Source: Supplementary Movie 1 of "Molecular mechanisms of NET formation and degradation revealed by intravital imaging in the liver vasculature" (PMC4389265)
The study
The authors inject methicillin-resistant Staphylococcus aureus (MRSA) into the bloodstream of mice and use spinning disk confocal microscopy of the exposed liver in living, anaesthetised animals to study the infection, neutrophil extracellular traps (NETs) and tissue damage.

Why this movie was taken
It looks at the liver during the first minutes after bacteria enter the blood. The mouse was naive (not previously infected). Red is an anti-F4/80 antibody marking Kupffer cells, the macrophages resident in the liver vessels. Bright green is GFP-labelled MRSA; overlap of red and green appears yellow. The paper describes hepatocytes as having green autofluorescence, with sinusoids (small vessels) as dark spaces between them. Single panel, after an opening title card. Bacteria were injected about 1 min after recording began; the caption gives about 10 min of recording. A clock is printed at top right and reads 00:20:06.373 in the last frame, so it may not start at zero. Frame interval is not stated. Scale bar 30 µm.

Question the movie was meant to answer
Where do the bacteria appear in the liver after injection, and how does their position relative to the Kupffer cells change over time?

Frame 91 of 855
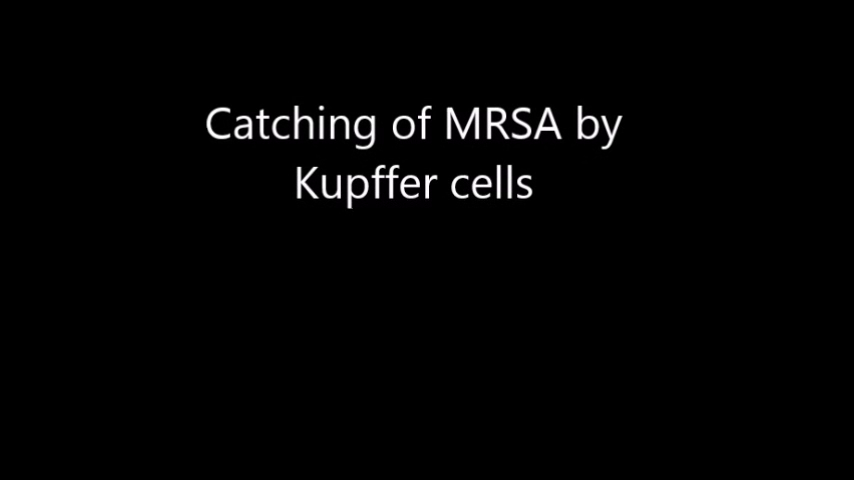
The liver filters blood arriving from the gut and the general circulation through sinusoids, narrow vessels running between plates of hepatocytes. Their endothelium is thin and fenestrated, flow is slow, and Kupffer cells, the resident F4/80-positive macrophages, sit inside the lumen with their bodies and processes exposed to passing blood. From other work, these cells are known to pull circulating bacteria out of flow within minutes, using receptors such as the complement receptor CRIg, which for Staphylococcus aureus can also bind lipoteichoic acid directly; captured bacteria are then engulfed and many are killed in acidifying phagosomes.

The experiment puts GFP-labelled MRSA into the blood of a naive mouse, so capture should depend on innate recognition rather than on a primed response. It asks whether bacteria stop on Kupffer cells, on endothelium, or keep flowing, and how soon. GFP overlapping F4/80 would show close association, but by itself cannot separate surface binding from internalisation, and it says nothing about killing.

The liver is not yet in view: this frame is only a title card, whose words "Catching of MRSA by Kupffer cells" state the authors' conclusion. The resting state of the sinusoids and macrophages before bacteria arrive therefore still has to be established from the first tissue frames.

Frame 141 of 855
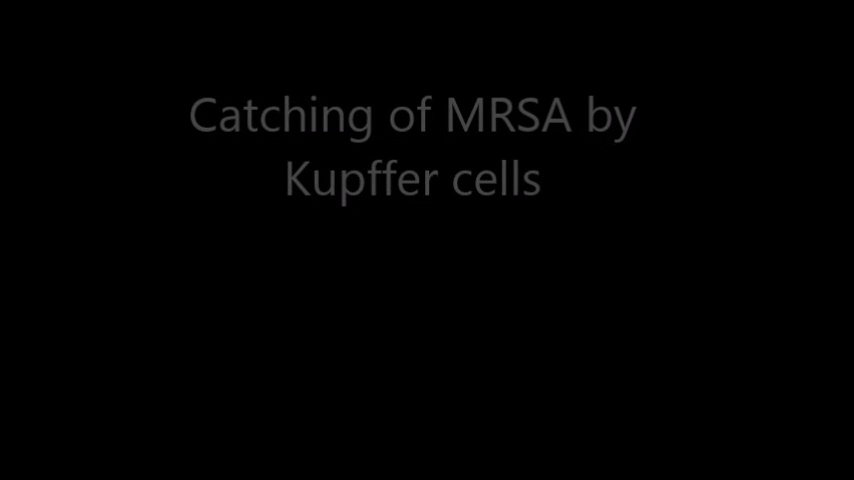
The liver has still not come into view: the title card is only fading out, so this interval holds no evidence about Kupffer cells, sinusoids or bacteria, and no experimental time can be read from it.

Because injection came about a minute into recording, the first tissue frames should catch the liver before MRSA arrives. They matter as the baseline: they will show where F4/80-positive cells sit along the sinusoids, and how much green hepatocyte autofluorescence is present without any GFP. Bacteria held by Kupffer cells should then appear as bright, compact points that stay put inside the vessels, whereas bacteria still carried by blood would flash through or be missed between exposures. Signal that was already there before injection cannot be counted as capture.

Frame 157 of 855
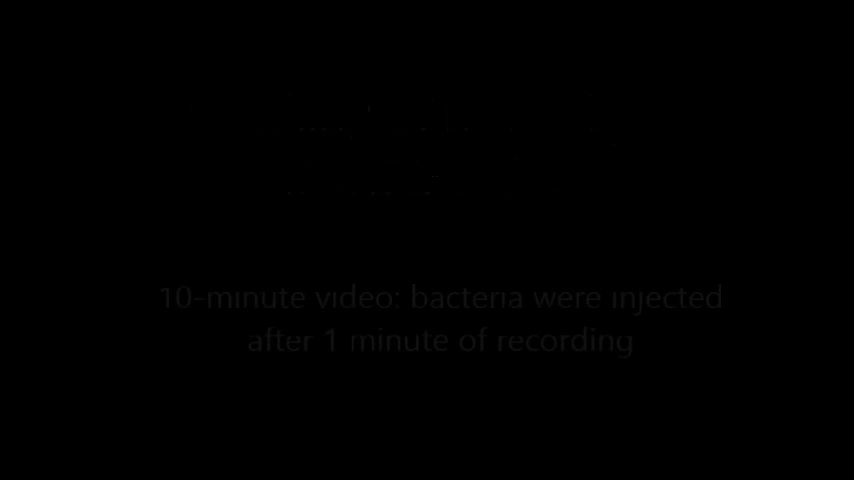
The liver is still out of view: a second caption is fading in, stating a 10-minute video with bacteria injected after 1 minute of recording, so neither Kupffer cells nor bacteria can be assessed yet. The faint specks left in the brightened picture are remnants of the earlier title, not GFP-labelled MRSA.

The caption gives the biological order, uninfected liver first and then exposure, but not a reliable length: ten minutes disagrees with the background's report that the printed clock ends at about 20 minutes, so the exposure may last nine minutes or nearer nineteen. Blood recirculates through a mouse in seconds, so bacteria should probably reach the sinusoids very soon after injection, and any longer delay in their build-up on Kupffer cells would reflect how the dose was delivered and how efficiently passing cells are caught, more than travel time. Either length is enough to follow binding and early uptake, but too short to judge bacterial killing from GFP alone.

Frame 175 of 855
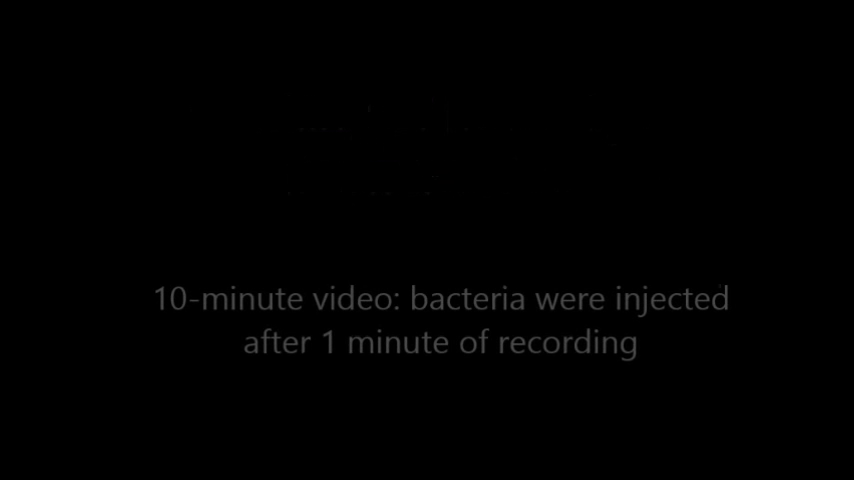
The liver has still not appeared: the injection caption is only growing clearer, so this interval shows nothing of Kupffer cells, sinusoids or MRSA, and no experimental time has passed.

One point is worth settling before the tissue arrives. Kupffer cells are largely sessile, anchored in the sinusoid with processes reaching into the lumen, so in other work they behave as fixed traps and blood delivers the bacteria to them. If that holds here, the F4/80-positive cells should keep their places while GFP points accumulate on them one by one. Bacteria that stop first on endothelium and only later overlap F4/80 would instead suggest transfer, or macrophage processes reaching out to them. The order in which each bacterium arrests and gains F4/80 overlap will therefore be more informative than the final overlap alone.

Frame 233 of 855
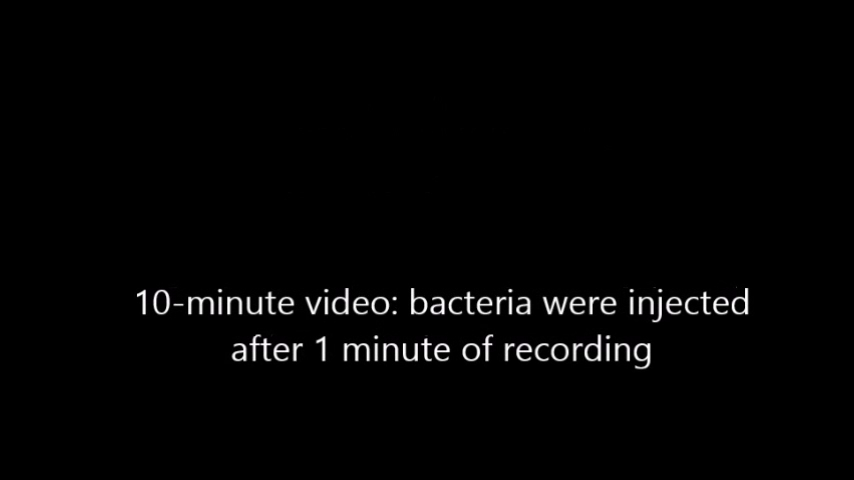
The liver is still not in view: the injection caption has only reached full brightness, so this interval gives no evidence on Kupffer cells, sinusoids or MRSA, and the baseline remains to be seen.

One further point bears on reading the tissue when it comes. The F4/80 antibody marks a surface protein of the macrophage, so it should outline each Kupffer cell's body and the thicker processes, while very thin extensions may be too faint to detect. A bacterium that stops just beside F4/80 signal could therefore already be held by an unseen process, or could be bound to endothelium or to a platelet. Arrest at a distance of several micrometres from any labelled macrophage would be better evidence for capture by something else.

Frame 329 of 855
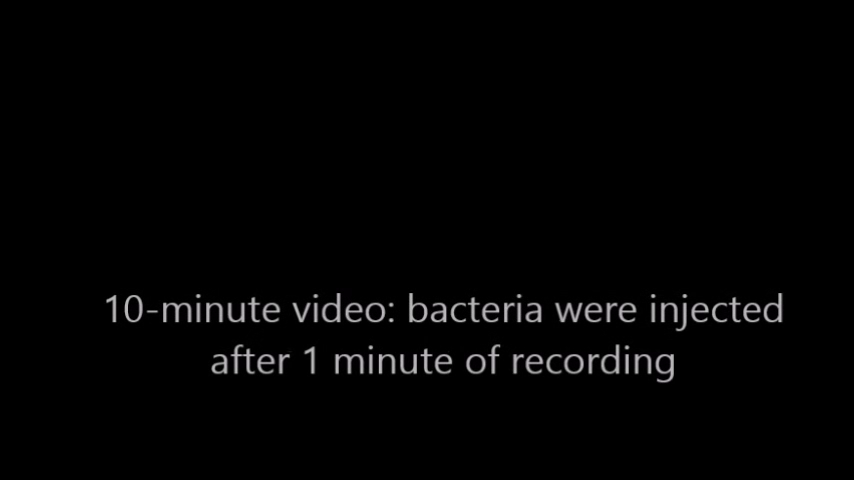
The liver is still out of view: the injection caption has begun to fade, so this interval shows nothing of Kupffer cells, sinusoids or MRSA, and the uninfected baseline is still to come.

How often the tissue was imaged will limit which bacterial behaviour can be resolved. The number of film frames cannot give that interval, because a film may hold each image for several frames; the printed clock has to be read. Blood in sinusoids, though slow, probably moves on the order of a hundred micrometres per second, so with images even a second apart a freely flowing bacterium would cross much of the field unseen. Bacteria that persist at one spot over successive clock readings will therefore be the arrested ones, and a scarcity of visible GFP early on would not prove that few bacteria are passing the macrophages.

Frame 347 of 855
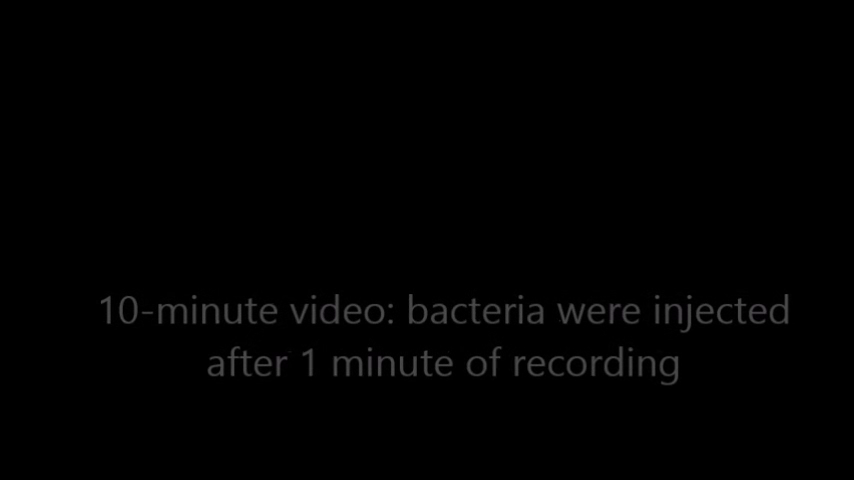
The liver is still not in view: the injection caption has nearly faded out, so nothing can yet be said about Kupffer cells, sinusoids or MRSA, and no experimental time has passed.

The number of bacteria each Kupffer cell catches need not be equal. In other work, Kupffer cells are denser near the portal inflow of the mouse lobule, and they meet blood before cells further along the sinusoid do. Uneven GFP loading among F4/80-positive cells could therefore reflect local blood supply and position as much as differences in the macrophages' ability to bind. Neutrophils, platelets and endothelium carry no label here, so the movie can show bacteria joining Kupffer cells but cannot identify another cell type that holds a bacterium away from F4/80.

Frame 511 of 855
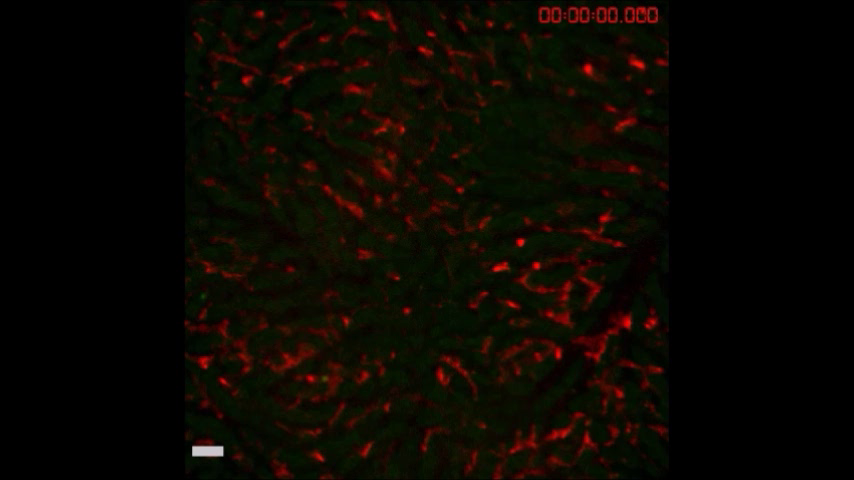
The liver is now in view at clock zero, before injection, with its Kupffer cells already in place as a standing filter. F4/80 marks many elongated, sometimes branched cells strung along the dark sinusoids between faintly autofluorescent hepatocyte plates, so blood crossing this roughly 470 µm field would probably meet several macrophages. The cells are unevenly spread: near the centre, where sinusoids seem to converge, perhaps towards a central venule, they cover only about 2% of the tissue, against about 15% in the dense group beside a wider dark vessel. That would fit the known periportal bias, but no zonal marker confirms it.

No widespread bright GFP is present. A few faint green specks, one overlapping F4/80, predate MRSA and are probably autofluorescent material; they must not be counted as capture. How often the tissue was imaged cannot be judged from a single clock reading.

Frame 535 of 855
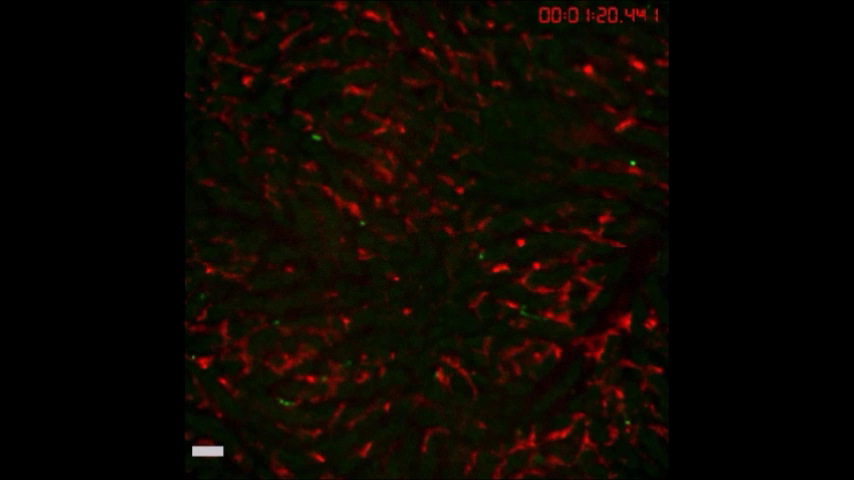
MRSA has now reached the sinusoids and is meeting the Kupffer cells. About ten new GFP points appear across the field at 1:20, with none at 0:54; images are about 27 seconds apart, so bacteria arrived within that step, as expected for cells carried by circulating blood after an injection at about one minute. Their scatter fits delivery through many sinusoids at once.

Contact with macrophages is mixed so far. One point already overlaps a curved F4/80-positive cell, one lies at the tip of an elongated cell, and another sits beside a cell near the edge of the field, while several are in sinusoids a few micrometres or more from any F4/80 signal. Two signals, and fainter ones, are drawn out along the vessel, one of them for about 25 µm between two Kupffer cells; these are probably bacteria moving during the exposure, though short rows of bacteria would look similar. In other work, circulating yeast appear as such streaks in liver sinusoids before stopping abruptly (PMC6783440). A single time point cannot show which have arrested.

The Kupffer cells kept their places and shapes throughout, supporting the fixed-trap view. The specks present before injection remain where they were, so they are background.

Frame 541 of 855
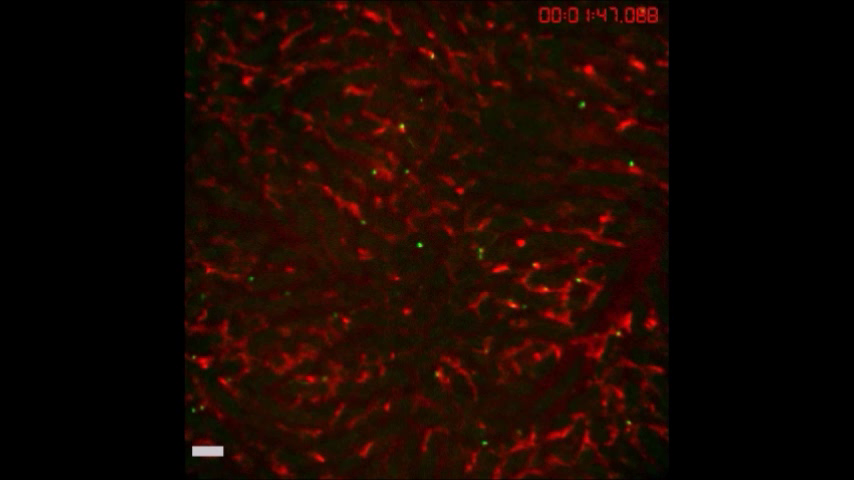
Kupffer cells are now stopping bacteria from the flow. Between 1:20 and 1:47 the GFP points rise from about ten to about thirty, and roughly half now overlap F4/80, several times more than chance placement would give; these include points on the dense, branched group next to the wide vessel. At least five points seen at 1:20 have held position for 27 seconds, among them those on the curved cell, at the tip of an elongated cell and beside the cell near the edge of the field, so these bacteria are probably tethered. Whether they have been engulfed cannot yet be told.

The drawn-out signals have gone, which supports reading them as moving bacteria. Where one of them had been, a compact point now sits just off the tip of a Kupffer cell, perhaps the same bacterium arrested. Other new points lie clear of any F4/80, one in the sparse centre; these could be passing, or held by endothelium or an unlabelled process.

The macrophages have not visibly moved towards the bacteria. A faint F4/80-channel haze has risen, strongest inside the wide vessel and sinusoids, perhaps free antibody flushed in with the injection, and should not be read as Kupffer cells spreading.

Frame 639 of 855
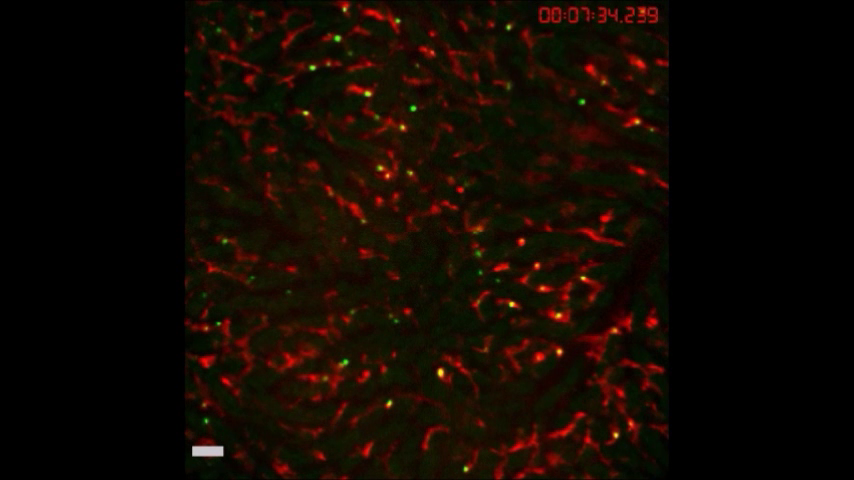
Kupffer cells are now the main place where MRSA stays. From 1:47 to 7:34 the visible bacteria roughly double to about sixty, and nearly three quarters overlap F4/80, against about one in six expected by chance. Loading is clear in the branched group beside the wide vessel: one cell brightens by 3:34, and two neighbours gain GFP at about 4:01 and 4:54 and stay bright. This stepwise gain, fastest in the first minute, probably reflects recirculating bacteria being caught on successive passes. A few points that first sat beside macrophages now overlap F4/80: one touches the rim of a round cell at 4:54 and lies over its body by 6:15, as expected if the cell draws it onto its surface or inside, though slight focus shifts could contribute.

Capture is neither complete nor always permanent. The bacterium in the sparse centre is gone by the next image, 2:14, so it was only passing or briefly held, and one beside a Kupffer cell held for more than five minutes before disappearing after 6:40, by detachment or leaving focus. Another has stayed clear of F4/80 since 1:47, possibly on endothelium.

The vessel haze has faded, consistent with free antibody clearing. Images come about every 27 seconds, so briefer contacts are missed.

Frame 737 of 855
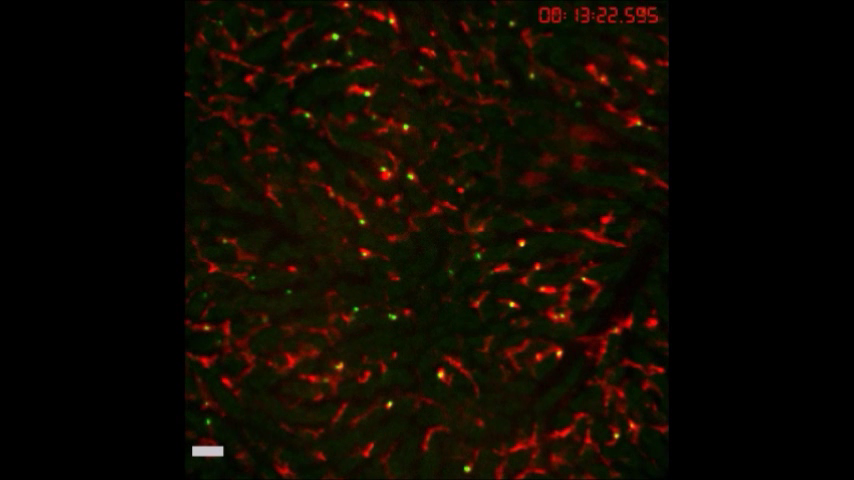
Capture by Kupffer cells has slowed and become consolidation: between 7:34 and 13:22 the number of visible bacteria barely changes, with about three quarters still overlapping F4/80, and most points, including those beside the wide vessel, keep their places. This fits firm retention and probably a falling number of bacteria in the blood.

The macrophages gather in what they hold. Near the left edge of the field, a bacterium about 13 µm from a loaded Kupffer cell closes steadily on it at roughly 2 µm per minute from about 8:30, gaining F4/80 overlap until the two points merge by about 12:28. That pace and path suggest being drawn along a macrophage process rather than carried by blood. In the lower left, F4/80 signal roughly doubles around a bright pair of bacteria even as the vessel haze falls, consistent with wrapping. A cell near the sparse centre gains GFP at 8:01 and keeps it, so some loading continues.

Bacteria away from F4/80 are less secure. One bright point vanishes between 8:54 and 9:20, probably by detaching. Another dims in place from about 10:14, returns to nearly full brightness at 11:35 and dims again; that rebound argues for movement out of focus rather than bleaching or death.

The clock has passed ten minutes, so exposure is longer than the caption states.

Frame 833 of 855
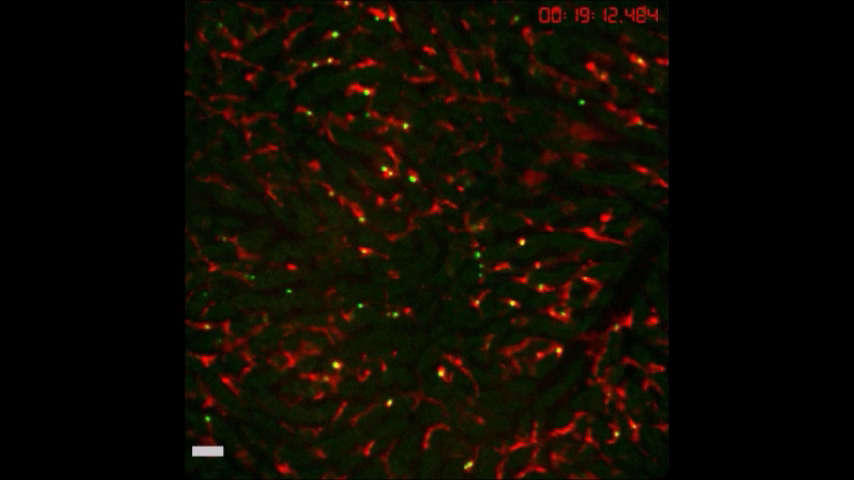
Kupffer cells mostly hold what they caught, 13 to 19 minutes into the recording, and add MRSA only occasionally: the number of visible bacteria stays level. One clear addition is a point that appears on a previously empty F4/80-positive cell near the top edge at 15:10 and remains, so some bacteria still circulate, or are released elsewhere and recaptured. Other changes are within loaded cells. A macrophage in the branched group, already carrying GFP, brightens by 16:31 and then partly dims, so focus or rearrangement is more likely than a lasting gain. A small branched cell nearer the sparse centre, weakly loaded before, brightens by 19:12. In the lower left, the bacterial pair becomes a compact bright point inside stronger F4/80, consistent with continued wrapping or uptake.

Retention without F4/80 overlap also continues. One bacterium near the centre stays put throughout. The one that had dimmed near the field's edge is back to full brightness by 15:10 and remains, so it was out of focus rather than lost or dead; endothelium or thin, unlabelled processes may hold it. Two faint points near the central one are just visible at 18:45 and clear at 19:12, so their arrest is unproven.

The macrophages stay in place, and persistent GFP cannot show whether engulfed bacteria are alive.

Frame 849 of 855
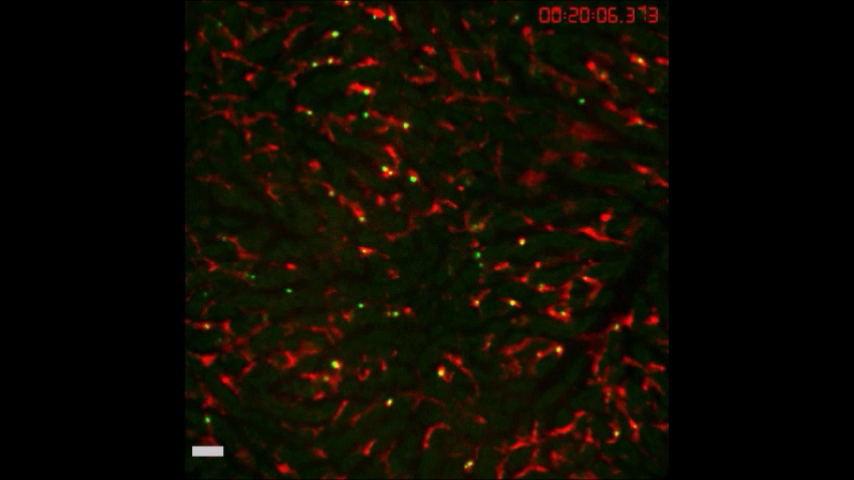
The Kupffer cells end the recording as a stable, loaded filter: between 19:12 and 20:06 they keep their places, and nearly all the MRSA overlapping F4/80 stays put, so these bacteria are firmly bound or already engulfed.

The small changes are among bacteria without clear F4/80 overlap. Of the two faint points that joined the central bacterium, one holds for the full 54 seconds, so it has probably arrested, while the other fades by 19:39, through detachment or loss of focus. A point close to Kupffer cells in the upper left brightens by 19:39 and stays bright; its brightness has swung up and down since about 15:10, so a focus change is likelier than a second bacterium.

Over the whole movie, MRSA arrived scattered through the sinusoids, stopped increasingly on largely stationary macrophages, and was mostly retained there, with a minority held elsewhere. That supports rapid capture by Kupffer cells in a naive liver, but GFP persistence leaves internalisation and killing unresolved.

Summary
Liver sinusoids carry blood slowly past Kupffer cells, resident macrophages that work as a fixed trap. At 0:00 the F4/80-positive cells already lined the sinusoids unevenly, and only a few background specks were present in the GFP channel. MRSA appeared between 0:54 and 1:20, about ten points scattered through the field, some drawn out as if still moving, consistent with delivery by circulating blood. By 1:47 there were about thirty, roughly half overlapping Kupffer cells, and several had held for 27 seconds. The number then doubled to about sixty by 7:34, nearly three quarters overlapping F4/80 where about one in six would by chance. From 7:34 to 20:06 the number stayed nearly level: most captured bacteria kept their places, a few were drawn closer to a macrophage, and only occasional new ones were added, one as late as 15:10. The macrophages largely kept their places throughout, so bacteria came to them. Receptors such as CRIg, which can recognise lipoteichoic acid directly, are known from other work to mediate such capture (PMC13722319), but none was tested here. Internalisation and killing remain unresolved.

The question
Bacteria first appeared scattered in the sinusoids, most clear of Kupffer cells but at least one already overlapping one (frame 535, 1:20). Overlap with F4/80 rose to about half by frame 541 (1:47), was nearly three quarters by frame 639 (7:34) and mostly persisted to frame 849 (20:06). Of bright bacteria that settled by 7:34, over 90% of those first seen on F4/80 were still there after 19 minutes, against just over half of those first seen away from it, although some of the losses were mergers or focus changes. A few bacteria moved from beside macrophages to overlapping them; others stayed separate or disappeared. The movie answers clearly where MRSA accumulates, but only partly how each bacterium gets there, because 27-second steps miss brief contacts and one focal plane cannot separate binding from uptake. The clock runs to 20 minutes although the caption says ten, so absolute durations are uncertain; the order of events is not.

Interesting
First, some bacteria stay arrested without F4/80 overlap. One held its place from 1:47 to 20:06; it dimmed from about 10:14 and was bright again by 15:10, which fits loss and return of focus rather than detachment or death. Endothelium, platelets, neutrophils or thin macrophage processes might hold such bacteria. I am confident of the persistence, unsure of the holder. Labelling CD31, platelets and Ly6G, and depleting Kupffer cells, would test this.

Second, loading is uneven: only about a quarter of F4/80-positive structures carry GFP at 20:06, hardly different from 7:34, and many in the dense region near the wide vessel are empty. Local flow, chance at a low dose or differing receptor levels could explain it. I am fairly sure of the pattern within this plane. Flow tracers, zonal markers, CRIg staining and several doses would separate these causes.

Third, some bacteria are drawn to a macrophage only after stopping, without obvious macrophage migration. One moved about 10 µm at roughly 2 µm per minute until it merged with a loaded Kupffer cell between about 8:30 and 12:28, and F4/80 signal built up around another pair. Transport along a process, membrane wrapping or engulfment would fit. Global tissue drift is too small to explain the first case, so I am fairly confident of the movement but not of the mechanism; focus change remains possible for the second. Fast z-stacks with a pH-sensitive bacterial label and blocked actin assembly would test it.

